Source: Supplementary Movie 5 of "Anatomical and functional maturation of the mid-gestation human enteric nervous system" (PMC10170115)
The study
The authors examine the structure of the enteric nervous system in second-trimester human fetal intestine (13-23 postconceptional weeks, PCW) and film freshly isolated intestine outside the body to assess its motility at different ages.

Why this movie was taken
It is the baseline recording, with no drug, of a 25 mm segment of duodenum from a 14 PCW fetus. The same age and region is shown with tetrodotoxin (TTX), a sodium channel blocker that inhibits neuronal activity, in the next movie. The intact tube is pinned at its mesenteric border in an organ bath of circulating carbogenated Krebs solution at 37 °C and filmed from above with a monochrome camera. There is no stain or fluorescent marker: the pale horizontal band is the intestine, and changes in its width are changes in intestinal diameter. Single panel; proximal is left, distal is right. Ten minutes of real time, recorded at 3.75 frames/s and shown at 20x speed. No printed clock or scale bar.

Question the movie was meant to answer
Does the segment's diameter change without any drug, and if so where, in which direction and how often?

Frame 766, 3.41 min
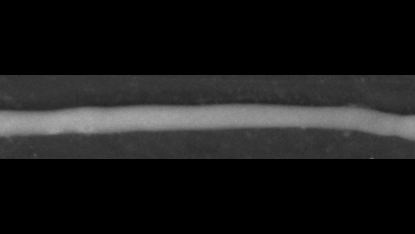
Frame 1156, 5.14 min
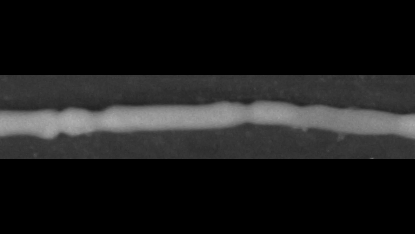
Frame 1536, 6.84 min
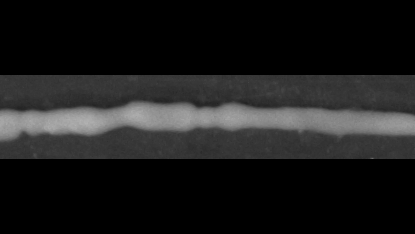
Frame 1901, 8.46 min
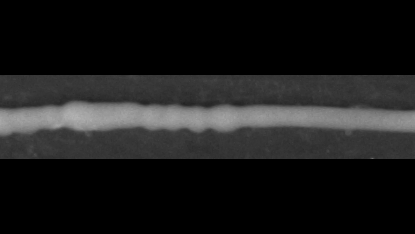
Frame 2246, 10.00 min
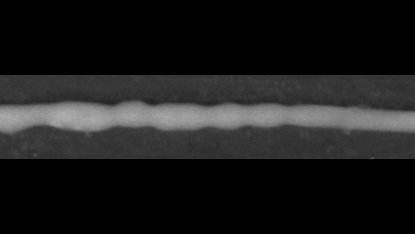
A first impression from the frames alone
The frontier of contracting muscle advances over minutes, far slower than the rings it contains. Frames: the stomach-side border of the distal cluster moves from about 0.67 of visible length at 4.57 min to about 0.47 at 6.84 min. One-sided notches at the stomach-side border of the proximal cluster move from about 0.15 (5.71 min) to 0.03 (7.14 min). If the view is 25 mm, both are about 2 mm/min, roughly tenfold slower than the 0.4 mm/s ring speed in note 10. The distally facing border of the proximal cluster seems to advance more slowly over the same period. In the first bout the opposite happens: reach shrinks beat by beat. Inference: each beat may leave the muscle just beyond its reach easier to excite, for example through calcium loading, stretch or better coupling, so recruitment is a second process on top of conduction. The bias toward the stomach end would be a polarity of recruitment. A slow diffusing mediator, or contents being pushed aside, could also move the border.

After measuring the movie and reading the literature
Fetal gut contraction zones widen over minutes
In one 14-week human fetal duodenum recording, all three measured edges of the zones of ring-like squeezing crept outwards at about 1-1.6 mm per minute, ten or more times slower than the rings inside them, and the paper's own figure already shows this, with and without nerve block.

Three tests that would settle the mechanism could not be run: calcium or electrical recording beyond the edge, gap-junction block, and draining the lumen. What follows is about shape changes only.

The widening is real. A diameter map shows two wedges of rings opening near 0.2 and 0.67 of the visible length at about 4.5 min and nearly meeting at 0.43-0.45 by 8 min. All three edges measured in this movie advance, at 1.0-1.6 mm/min on average; the distal one slows from 2.0 to 0.2. Rings inside travel at 0.31-0.43 mm/s. Steps are small with few reversals. The edge finder is nearly still in the quiet period, and shuffling cycles removes the trend, by a thin margin for one edge. One usable tissue tag drifted about 0.5 mm. The first bout shrinks, but irregularly.

Across four movies, 8 of 10 measured edges advance. Three are in the TTX movie, apparently the same segment; two of three advance in an 18 PCW TTX movie, where the third retreats; one in a 14 PCW jejunum is stationary. A 21 PCW TTX movie shows no clear front by eye. Slow widening is thus not a general rule.

The interpretation is only partly supported. Rings inside are several times larger than quiet-period oscillations, which fits recruitment. A pure phase account predicted about 1.8 extra cycles inside the distal wedge, which were not found, though the count is weak. TTX-sensitive nerve firing is not needed in this segment. The oral bias fails: under TTX the anal-going front is faster, 4.1 against 3.2 mm/min. The distal starting site and the meeting place recur under TTX, but the first proximal zone there enters from outside the view.

The wall just ahead was distended in 5 of 5 edges tested, reaching 6 px at the distal front. Stretch did not appear to speed recruitment: larger distension went with slower fronts in two edges and showed no clear trend in three, with time as a confounder; in one edge distension had almost no lead. Muscle beyond the edge may be active yet unable to close against fluid. That rival stays open.

The source paper plots this event in Fig. 2c, with and without TTX, and a similar one at 15 PCW in Supplementary Fig. 2a, without describing or measuring it in the passages read. The nearest other paper opened is a model in which pacemaker waves invade the gut. What is left as new is edge speeds, distension ahead and lack of fixed polarity, in essentially one segment.

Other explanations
1. Load-limited visibility (about 0.25): muscle beyond the edge fires but cannot narrow against trapped fluid. For: distension ahead in 5 of 5 edges, slower distal fronts with larger bulge in 2 of 5; in Movie 8 (0.1-2.6 min) one edge retreats at 1.3 mm/min while the facing one advances at 1.1, so the quiet stretch shifts orally. Against: at 2-4 min the tube is ring-free without a local bulge; distension had little lead in one edge. Not separable without electrical or calcium recording.
2. Phase winding by a slightly faster focus (about 0.1): the quiet stretch oscillates almost in synchrony at ring frequency (0.136-0.138 Hz; 0.126 in TTX). It predicts about 1.8 extra cycles inside the distal wedge; counts were 20.6-22.1 inside against 21.8 in the gap. Came out against, but phase at 0.1-0.3 px is unreliable.
3. Neural spread by TTX-sensitive firing: against, from Movie 6 (one segment). TTX-resistant transmission not excluded.
4. Drift, bath pump or focus (<0.05): one usable tag moved about 0.5 mm, edges move in opposite directions, and the rhythm differs between movies together with the rings.

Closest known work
Nearest: PMC10170115 (source, opened), which plots the same event without describing or measuring it in the passages read. Left as new: only the edge speeds, the distension ahead, and the lack of fixed polarity.
PMC9465477 (opened in full): simulated gut 'progressively invaded' by waves from a rostral pacemaker; nucleation sites drift. Same: slow myogenic change of territory. Differs: other wave sources are replaced, not quiet muscle; no front speed or distension.
PMC5319669 (passages): chick bidirectional waves, annihilation, speed; no widening territory in the passages read.
PMC8874353 (passages): chick wave origins and bidirectional spread; no widening territory in the passages read.
PMC7817771 (passages): mouse clusters and distended gaps, no simple diameter threshold; clusters abolished by TTX, unlike here.
PMC3989585 (passages): waxing and waning under nerve block, temporal rather than a moving edge.
PMC11458798 (passages): embryonic mouse calcium waves; no such edge in the passages read.
PMC11903454 (search opening only): latent rhythm suppressed in chick caecum, a lead.
Roberts 2010 (mouse ripples) was not found in the searches, so it is not excluded as prior description.

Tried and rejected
Variance-threshold edges: threshold dependent, and they cross the gap once fronts meet. Tissue tags at 0.72 and near 0.2 for drift: too noisy. Phase-conservation test: prediction not met, weak because of phase slips. Stretch speeds the front: no positive relation in 5 of 5 edges, negative in 2, confounded with time. Movie 8 proximal edge: two windows locked on a bright-column artefact (0.28, zero slope) and were discarded; only 0.1-2.6 min used. Movies 2 and 10: maps inspected, not measured. Mean D^2 as a volume proxy: only this movie, only the visible part, range about 6% over 10 min including a late fall, so fluid conservation is inferred.

